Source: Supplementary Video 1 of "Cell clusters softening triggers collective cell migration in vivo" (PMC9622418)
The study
The authors use the cephalic neural crest of Xenopus laevis embryos to ask how the mechanical properties of cell clusters and of their substrate relate to collective migration, and whether acetylation of microtubules (lysine 40 of α-tubulin) plays a part.

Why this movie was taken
It is an ex vivo dispersion assay. Neural crest clusters were dissected from embryos, placed on a stiff substrate (the methods describe fibronectin-coated glass-bottom dishes for this assay), allowed to attach and filmed. Three panels, labelled in the frames: left, Control; middle, HyperAcet (cells expressing α-tubulin K40Q, which mimics hyperacetylation); right, HypoAcet (cells expressing α-tubulin K40R, the hypoacetylated form). Grey is transmitted light. Cyan is not defined in the caption; it is probably a nuclear label (the methods use nuclear RFP for cell labelling). One picture every 6 min, 70 frames; the printed clock runs from 0 to 414 min. Scale bar 200 µm.

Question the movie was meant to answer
How do the cells of each cluster behave over time on this substrate, and does that differ between the three conditions?

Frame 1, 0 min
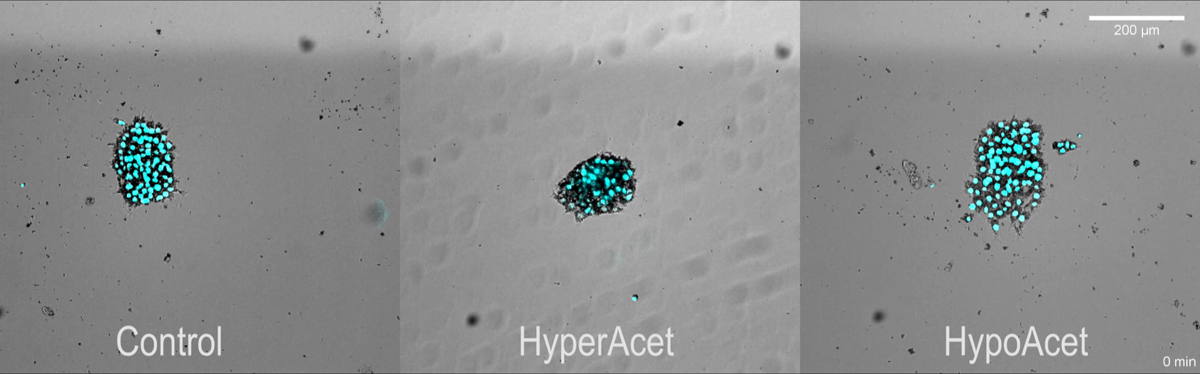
Cephalic neural crest cells start out as a cohesive group and, in the Xenopus embryo, migrate collectively. In culture on fibronectin, integrins grip the matrix, Rac-driven lamellipodia push outward at the free edge, and cadherin contacts hold neighbours together. When cells collide, contact inhibition of locomotion repolarises them away from each other, so a cluster normally spreads and then scatters. Microtubules feed into this balance by regulating adhesion turnover and, through factors such as GEF-H1, RhoA-driven contractility. The K40Q and K40R tubulins test whether K40 acetylation shifts that balance on a stiff substrate.

All three clusters are attached and still largely cohesive, roughly 150–250 µm long. Control cells are packed together, with short protrusions around the rim, so the edge cells have begun to probe the substrate. The HyperAcet cluster is equally compact; its dark body and partly blurred, probably nuclear, signal suggest cells stacked in more than one layer, with a few pointed protrusions at its margin. HypoAcet cells are already looser along one end, where individual cells reach outward, and a small group lies apart. That cluster is also larger, and the separate group may be left from dissection, so this head start cannot yet be attributed to K40R.

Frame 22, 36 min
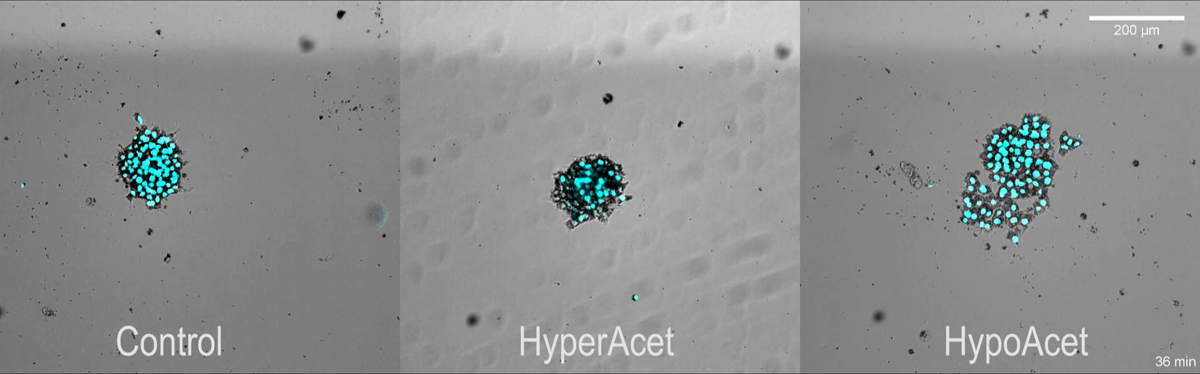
In the first half hour, the HypoAcet cluster begins to split internally, while Control and HyperAcet hold together. A small gap already lies between its dense main body and looser end at 0 min. By 12 min a cleft has opened along that line, and at 18–24 min only narrow bridges cross it. By 36 min cells join the two parts again across the middle, so contacts partly re-form. The position of that first gap favours a weak seam left by dissection, which gave way as loosely held cells pulled on the fibronectin and the main body drew together; K40R could still help by changing contractility or adhesion. One cell leaves the loose end by 12 min and is back beside it by 36 min. The separate small group stays beside the cluster.

Control cells draw into a rounder group, as tension and adhesion minimise free edge. One labelled cell stands clear of the rim from 12 min and has nearly closed the gap again by 36 min, though an unresolved thread may have held it. In control neural crest, strays near a cluster often turn back, drawn by secreted C3a (PMC3272547). The HyperAcet cluster also rounds up. Its edge cells extend pointed protrusions, so they are gripping and probing, but none escapes and the probably multilayered core has not flattened.

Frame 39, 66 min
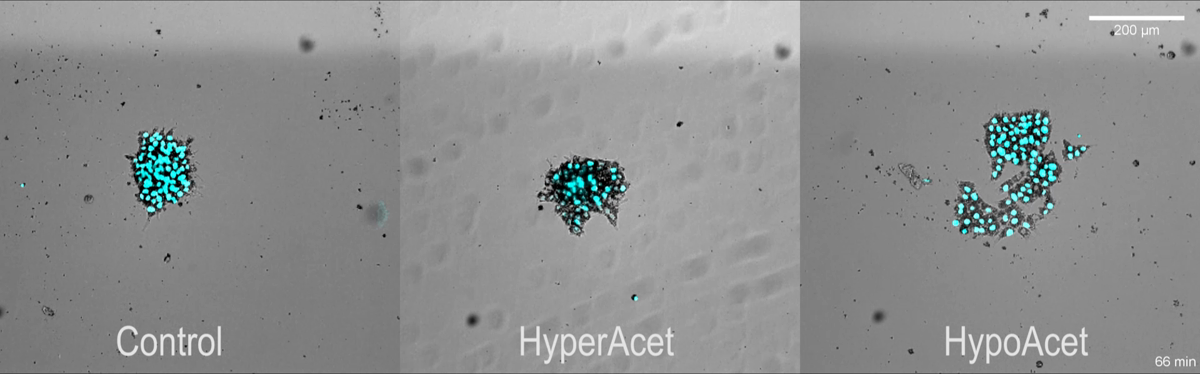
Traction on the fibronectin now visibly deforms all three groups, but only HypoAcet cells are pulling their cluster apart. From about 48 min the tissue between the compact block and the cells next to the cleft thins, slits appear in it at 60 min, and by 66 min it has parted, leaving a compact block, a curved band of cells and the looser group, joined by narrow cell bridges. Gradual thinning before parting suggests that contacts were stretched until the load fell on few cells. Because the densely packed part is now tearing too, a weak dissection seam alone explains it less well, though one cluster cannot establish a K40R effect.

HyperAcet edge cells advance without letting go. From 42 min two prongs grow from one side, one containing several nuclei, and the free edge between them is drawn into an arch, as expected of contractile tissue held between adhesion points. The core remains dark and probably multilayered.

Control cells regain their stray: it touches the rim by 42 min and has merged with it by 48 min, so the contact was restored, not repelled. The group becomes slightly elongated and angular, without dispersing.

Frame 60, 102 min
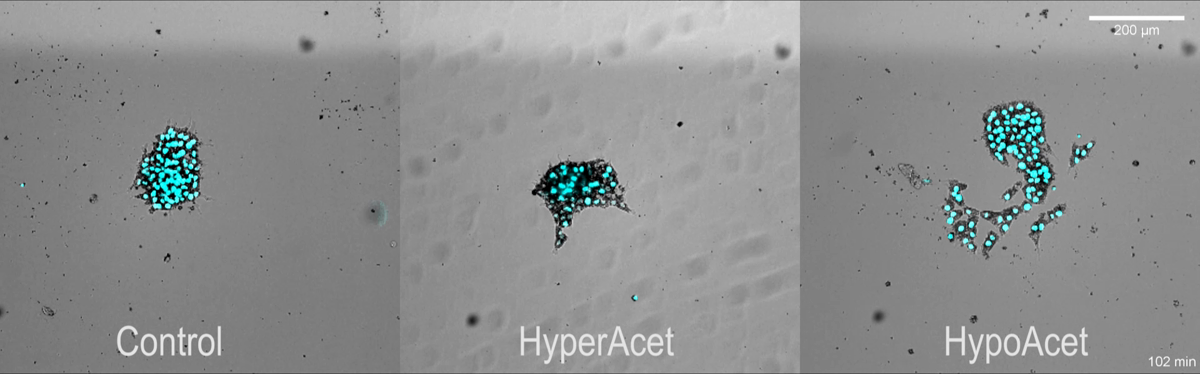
HypoAcet cells are now dispersing from the loose end of their cluster, while the packed part coheres again. From 78 min, small groups split off that loose end, and by 102 min it has thinned into short chains, pairs and a few nearly isolated cells. Progressive separation after contact is consistent with contact inhibition of locomotion, though individual collisions cannot be followed here. Meanwhile the compact block rounds up and its bridge to the curved band thickens into a continuous column. The tear I described at 66 min therefore did not run through, which weakens my argument against a dissection seam.

HyperAcet cells pull harder on their contacts without breaking them. The larger prong narrows from a broad wedge to a strand about one cell wide, its tip cell held by a thin neck at 102 min. The second prong shortens near 78 min, then re-extends sideways, widening the arch; adhesion there is probably being renewed.

Control cells only reshape their cohesive group, with short rim protrusions and no escape.

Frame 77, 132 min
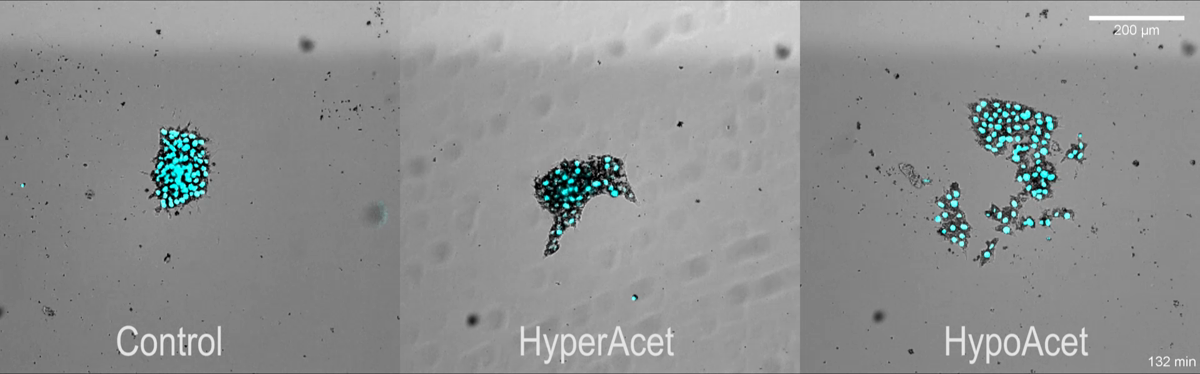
HypoAcet cells now spread even in the packed block, so outward movement is no longer confined to the loose end. From about 120 min the block that had rounded up flattens and broadens and its nuclei move apart, probably as lamellipodia pull cells outward faster than contacts and cortical tension gather them in. The column stays attached to it. At the loose end the chain breaks early in the interval, leaving a group of about thirteen cells on one flank, a smaller middle group and a near-isolated pair. One stretched cell, which stood apart at 102 min, touches the middle group by 114 min and spans the space to the column by 120–132 min. Contacts therefore form as well as break: this is fragmentation with exchange of neighbours more than full single-cell scattering.

HyperAcet cells feed into the large prong rather than escape: the thin neck fills in and several nuclei now line a thicker strand. Nuclei in the core become easier to separate and the dark areas lighten, suggesting that stacked cells are beginning to spread. The arch persists, so contacts still carry tension.

Control cells keep probing with short protrusions, but one flank draws in and the group narrows slightly; cohesion still dominates.

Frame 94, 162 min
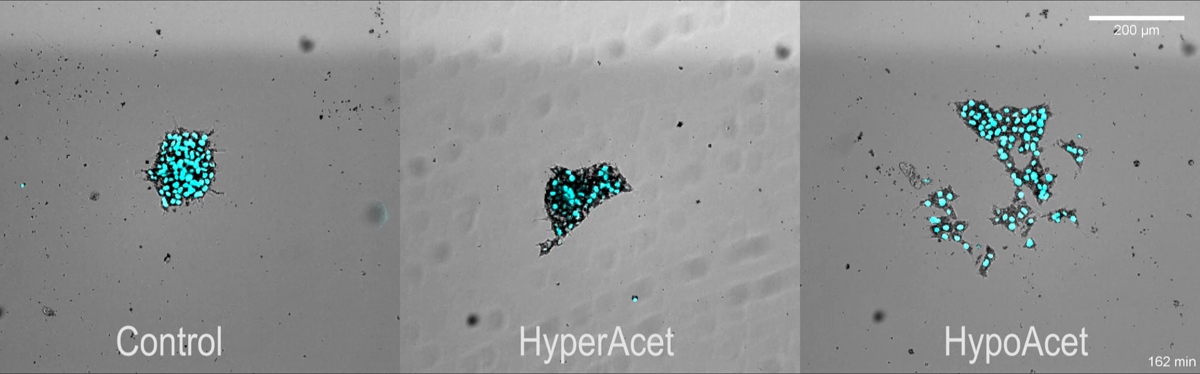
HyperAcet cells now turn traction into whole-cluster contraction. The base of the large prong is drawn into the body and the flank opposite the arch pulls inward, mostly after 144 min. The arch flattens into a nearly straight edge between the two tips, while the large prong's tip cells stay anchored, stretched out on a thin neck. Cells probably advanced into the arch while actomyosin tension gathered in the rear. The core darkens and its nuclei crowd again, so the flattening I inferred at 132 min was not sustained.

HypoAcet cells keep loosening. The packed block draws out to a point at its outer corner. From about 138 min gaps open where it joins the column, and by 150 min they form one hole of roughly 800 µm² crossed only at its sides by narrow bridges. The flank group separates into a four-cell piece and a larger one, linked by a single thin cell. The cell that had spanned the space to the column settles into the middle group, and by 156 min a second column cell has taken hold there, so the link is renewed while contacts around it fail.

Control cells extend longer rim protrusions and the group rounds slightly, but none leaves: probing strengthens without overcoming cohesion.

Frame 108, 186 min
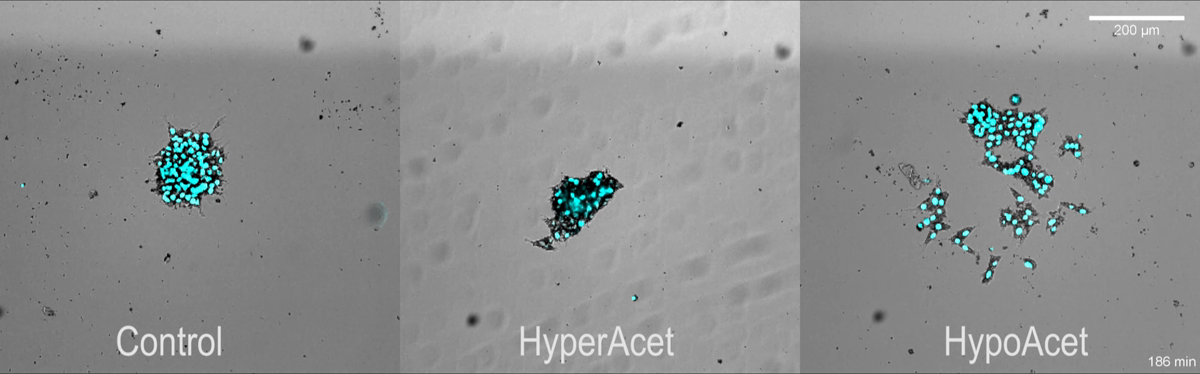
HyperAcet contraction now takes back ground its edge cells had won. The body shortens into a compact oval as the flank opposite the arch keeps moving inward, and the second prong, still sharply pointed at 180 min, pulls back by 186 min, so adhesion there probably yielded to actomyosin tension. The large prong's tip cells hold, and paler cells spread at its base while blurred nuclear signal persists in the core, suggesting local flattening beside tissue that is still stacked. No cell has detached.

HypoAcet cells lose more contacts, and one changes sides. By 180 min the cell linking the column to the middle group lets go of the column and stays with the middle group, its pointed tail still aimed at the side it left. A trio breaks away from the flank group by 174–180 min and one cell stands alone beyond it, closer to true scattering. The hole between column and block widens to about 1,400 µm² by 168 min and then flattens, with cells still bridging both sides, while the block's pointed corner retracts. The round labelled cell beside the block probably drifted in rather than leaving it.

Control cells extend longer, finer protrusions, including one pair at a corner, but remain cohesive.

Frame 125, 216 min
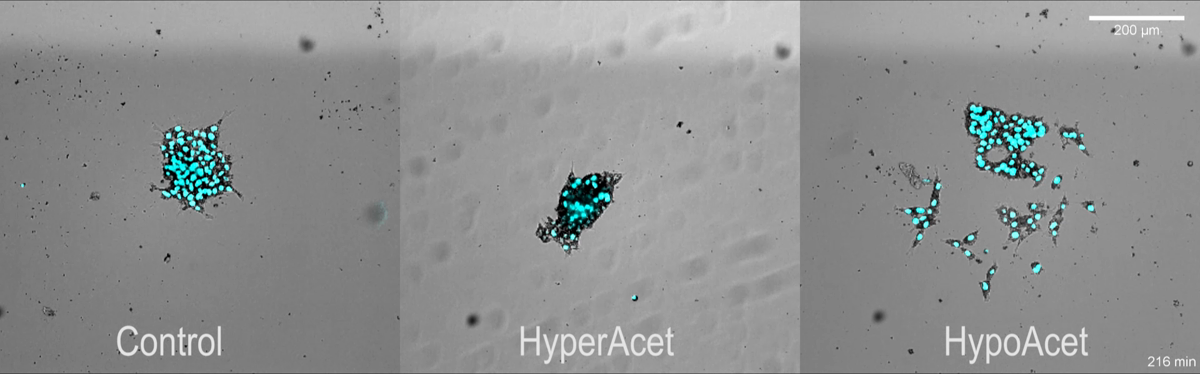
HypoAcet cells re-form contacts in the packed part while its edge still sheds cells. The column shortens and is drawn up beneath the block, so the hole between them shrinks to roughly half its area at 186 min and a straight-edged, angular sheet forms; contraction and renewed adhesion probably both contribute. At the column's far end, a large labelled cell protrudes at 198 min and is separate from 204 min. Farther out, cells stretch into thin chains and small groups, without rejoining the main sheet. The round cell beside the block disappears after 192 min while others pass briefly through the field, supporting the view that it was drifting.

HyperAcet tip cells keep hold until about 210 min, then retract into a blunt end by 216 min, so tension again outlasts adhesion there. Paler cells spread at both ends of the cluster, but the core stays dark and probably stacked, and none detaches.

Control cells broaden slightly into an angular group with protrusive corners; edge traction is increasing, yet contacts hold.

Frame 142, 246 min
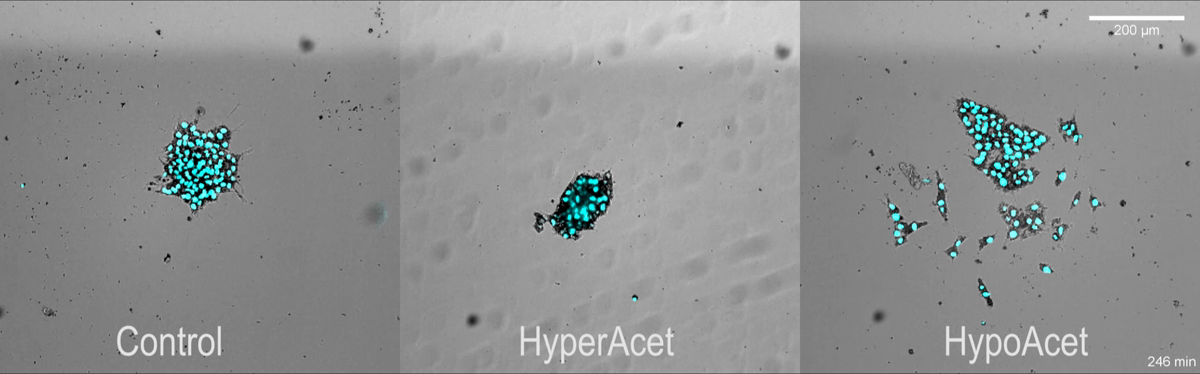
HypoAcet cells now nearly close an internal gap while their outer contacts both break and re-form. The hole shrinks from 222 min, cell material enters it by 234 min, and at 246 min only a sliver on one side remains. Free-edge cells probably crawl in over exposed fibronectin, perhaps helped by contraction, so these cells can still cohere. The sheet's nuclei also become easier to separate, a sign of further flattening. Farther out, by 228 min a short chain leaves its group, a trio splits into a pair and a single cell, and another trio loses its end cell. A cell that comes off the flank group by 234 min touches it again by 246 min. The separations fit contact inhibition of locomotion, but this return shows that contact does not always repel, and the middle group holds together as a thin patch.

HyperAcet cells contract into a smoother oval: the broad end narrows to a small tip on a thin neck, and a second point retracts by 246 min. The core nuclei become more distinct, perhaps through modest flattening.

Control cells extend more fine protrusions around a star-shaped rim, still without escape.

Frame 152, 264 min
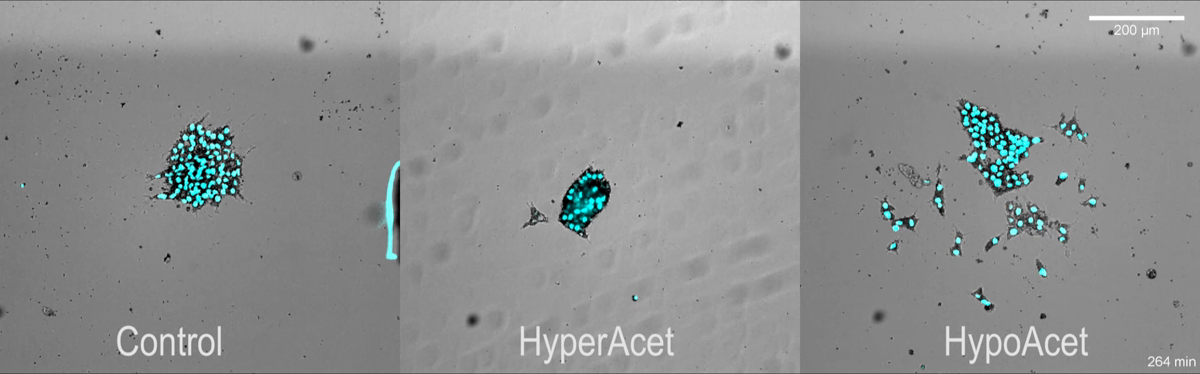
HyperAcet tissue loses its first cell when tension breaks a cell-cell contact instead of the cell's grip on fibronectin. By 252 min the thin neck has parted. The tip cell stays near its anchorage, then spreads into a three-pointed shape with fine protrusions, while the cluster draws back into a smooth oval and by 264 min covers about a quarter less substrate than at 246 min. The gap therefore comes more from cluster retraction than from the cell's own advance. This reverses the earlier retractions, where adhesion yielded first. The escaped cell lacks clear nuclear signal, so it may not express K40Q and is weak evidence for how HyperAcet cells behave. The core stays dark and probably stacked.

HypoAcet cells fail to seal the internal gap. It is still a sliver at 252 min but is widening again by 264 min, as the strand of cells on its outer side is drawn away from the sheet; opposing pulls probably reopen a contact that had barely formed. At the periphery, the cell that had just rejoined the flank group separates again, while a cell beside the middle group appears to rejoin it.

Control cells pull in one pointed corner, but on another flank two labelled cells stretch outward as points. None escapes.

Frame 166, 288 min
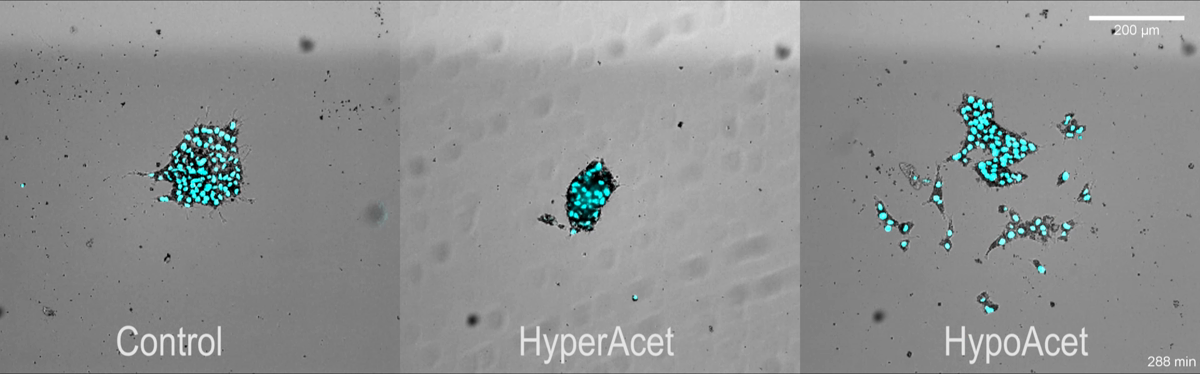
HypoAcet cells rebuild some contacts while the main sheet opens. The internal gap grows to roughly 500 µm² by 276 min, and by 282 min its outer border parts, so the hole becomes a bay open to the free edge, flanked by a thin arm of cells with a labelled cell at its end. Opposing pulls on the few bordering cells probably broke them apart. Meanwhile, from about 276 min the middle group gathers from a loose patch into a band, and a neighbouring, previously separate cell becomes linked to its end with a long trailing process. Two lone cells on the far flank also meet by 276 min and stay together. Scattering is therefore partly reversible. C3a co-attraction, which brings strays back to control clusters (PMC3272547), is one possible cause.

The escaped HyperAcet cell does not migrate away. It extends a long process outward at 270 min, withdraws it by 276 min, then reaches back toward the cluster, which sends a labelled edge cell to meet it. By 288 min the two almost touch; the escaped cell looks shrunken and lumpy, either retracting or perhaps dying. The cluster's pointed end also retracts, and its core remains dark.

Control cells pull their edges straighter between corners. On one flank one cell extends a longer process and, at the corner beside it, a labelled cell stretches until only a thin neck holds it, but none detaches.

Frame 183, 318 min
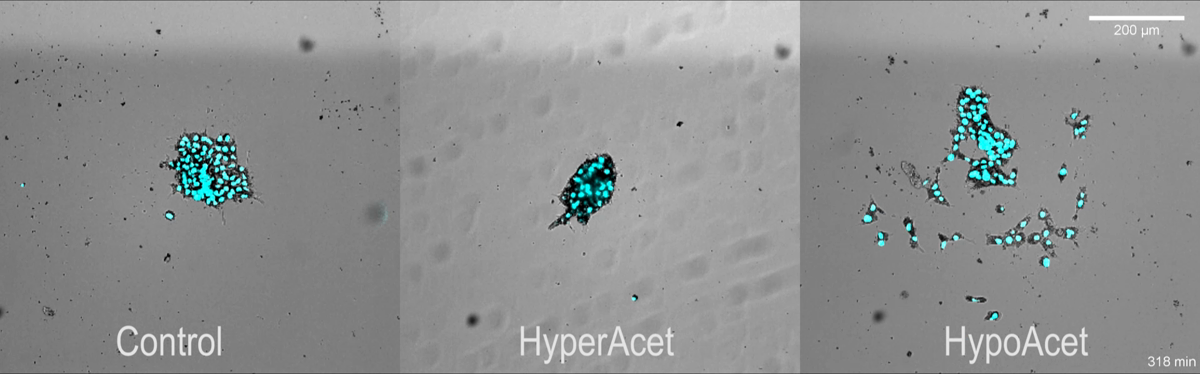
A Control cell breaks free. The long flank process retracts and the group squares up by 300 min, leaving the labelled corner cell that had been stretched out beside it still attached; by 306 min that cell is off the corner, so it came from the group rather than drifting in. Actomyosin tension probably drew the group away and broke a thinned contact. The cell rounds up and by 318 min lies about 25 µm farther off, looking released rather than actively crawling. Nuclei crowd on that side of the group.

The escaped HyperAcet cell rejoins its cluster by about 294–300 min, so contact restored adhesion rather than repelling it. It stretches an anchored process outward until 306 min, pulls it in by 312 min, then a short prong with labelled nuclei at its base regrows. This argues against my suggestion that it was dying. The core stays blurred, probably stacked.

HypoAcet cells resume scattering: the middle band loosens into sparsely linked cells, a chain on one flank breaks up, and the farthest small group has split by 318 min. In the main sheet, the end of the arm reaches the lower block again by about 312 min, closing the mouth of the bay. The space behind it still grows to roughly 1,000 µm² by 318 min as nuclei crowd to one side, probably through contraction against anchored edges.

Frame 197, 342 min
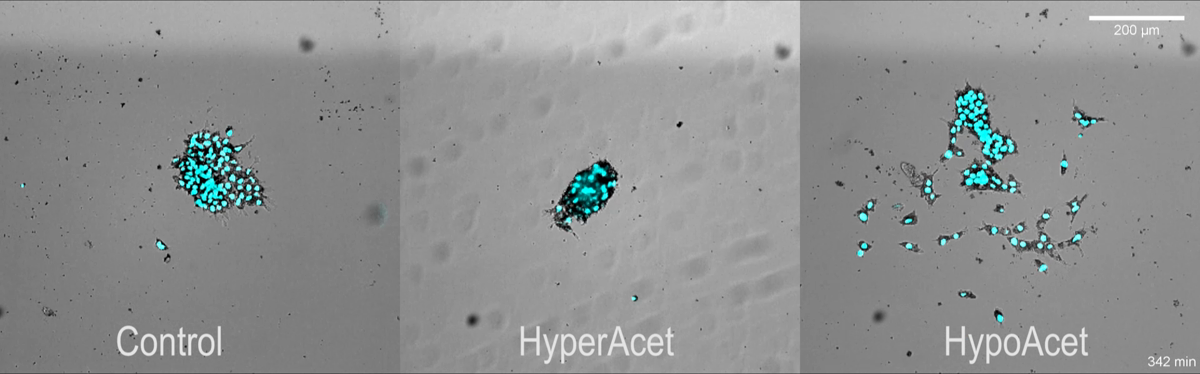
Control cells now start to leave on their own. The separated cell moves steadily away from the group throughout, covering roughly 65 µm, and elongates by 342 min. I called it left behind at 318 min, but this looks like active migration, perhaps repelled by its former neighbours, though some drift cannot be excluded. One lower flank also broadens into a lobe whose nuclei are spaced apart, so traction is locally loosening the group without breaking it.

HyperAcet cells again advance and retract as part of the cluster. The prong forks into fine protrusions by 330 min, then its long tip withdraws by 336 min. Its labelled cells remain outward and spread into a blunt, paler front with renewed protrusions, while the blurred core stays probably stacked. None detaches.

HypoAcet cells let the bay open outward as bordering cells part, leaving the lower block joined by only a narrow link. This probably reflects opposing pulls on weakened contacts. Two outlying cells move farther apart, while the middle group's stretched cells stay partly linked by thin processes.

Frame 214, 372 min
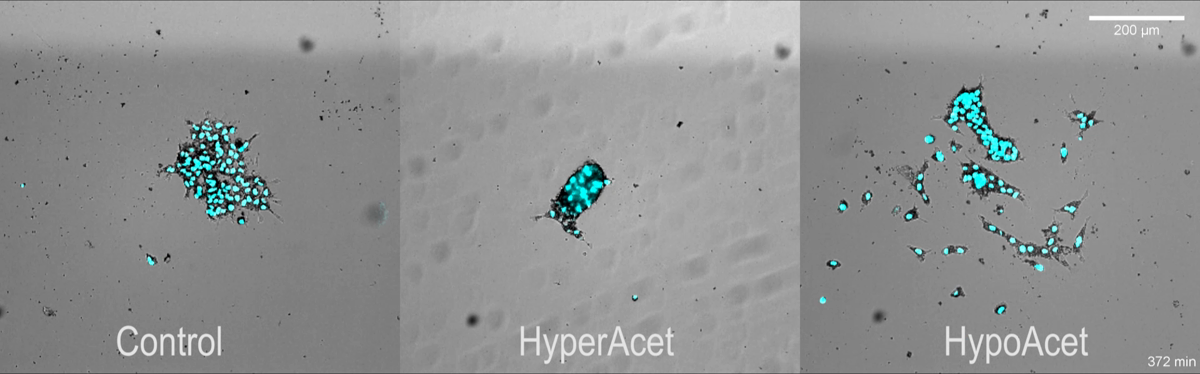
HypoAcet cells now break the sheet itself. The narrow link still holds at 348 min, thins to almost nothing at 354 min, and has parted by 360 min; the gap then widens as both pieces draw into elongated masses. Contractile recoil probably follows contact failure. Cells also come away from the upper piece's flank. Far out on that side a round labelled cell leaves its neighbour at roughly 5–7 µm per minute, fast and without protrusions, so it is probably drifting rather than crawling away. The middle group, by contrast, keeps its links and gathers into a curved chain.

HyperAcet cells divide their paler front into two anchored prongs. A labelled cell advances along the longer one, and the edge between them is drawn into an arch, so traction and tissue tension rebuild the 66 min geometry. A point at the opposite end appears by 354 min and retracts by 360 min; the dark core stays compact and none detaches.

Control cells spread: the group covers about a quarter more substrate at 372 min than at 342 min, nuclei space out, fine protrusions lengthen, and a gap opens inside its lower flank by 366–372 min. A rounded labelled cell appears just off the lower rim between two pictures, at 354 min, and then stays still; whether it was shed or drifted in is unclear. The escaped cell moves about 40 µm farther away, supporting active migration.

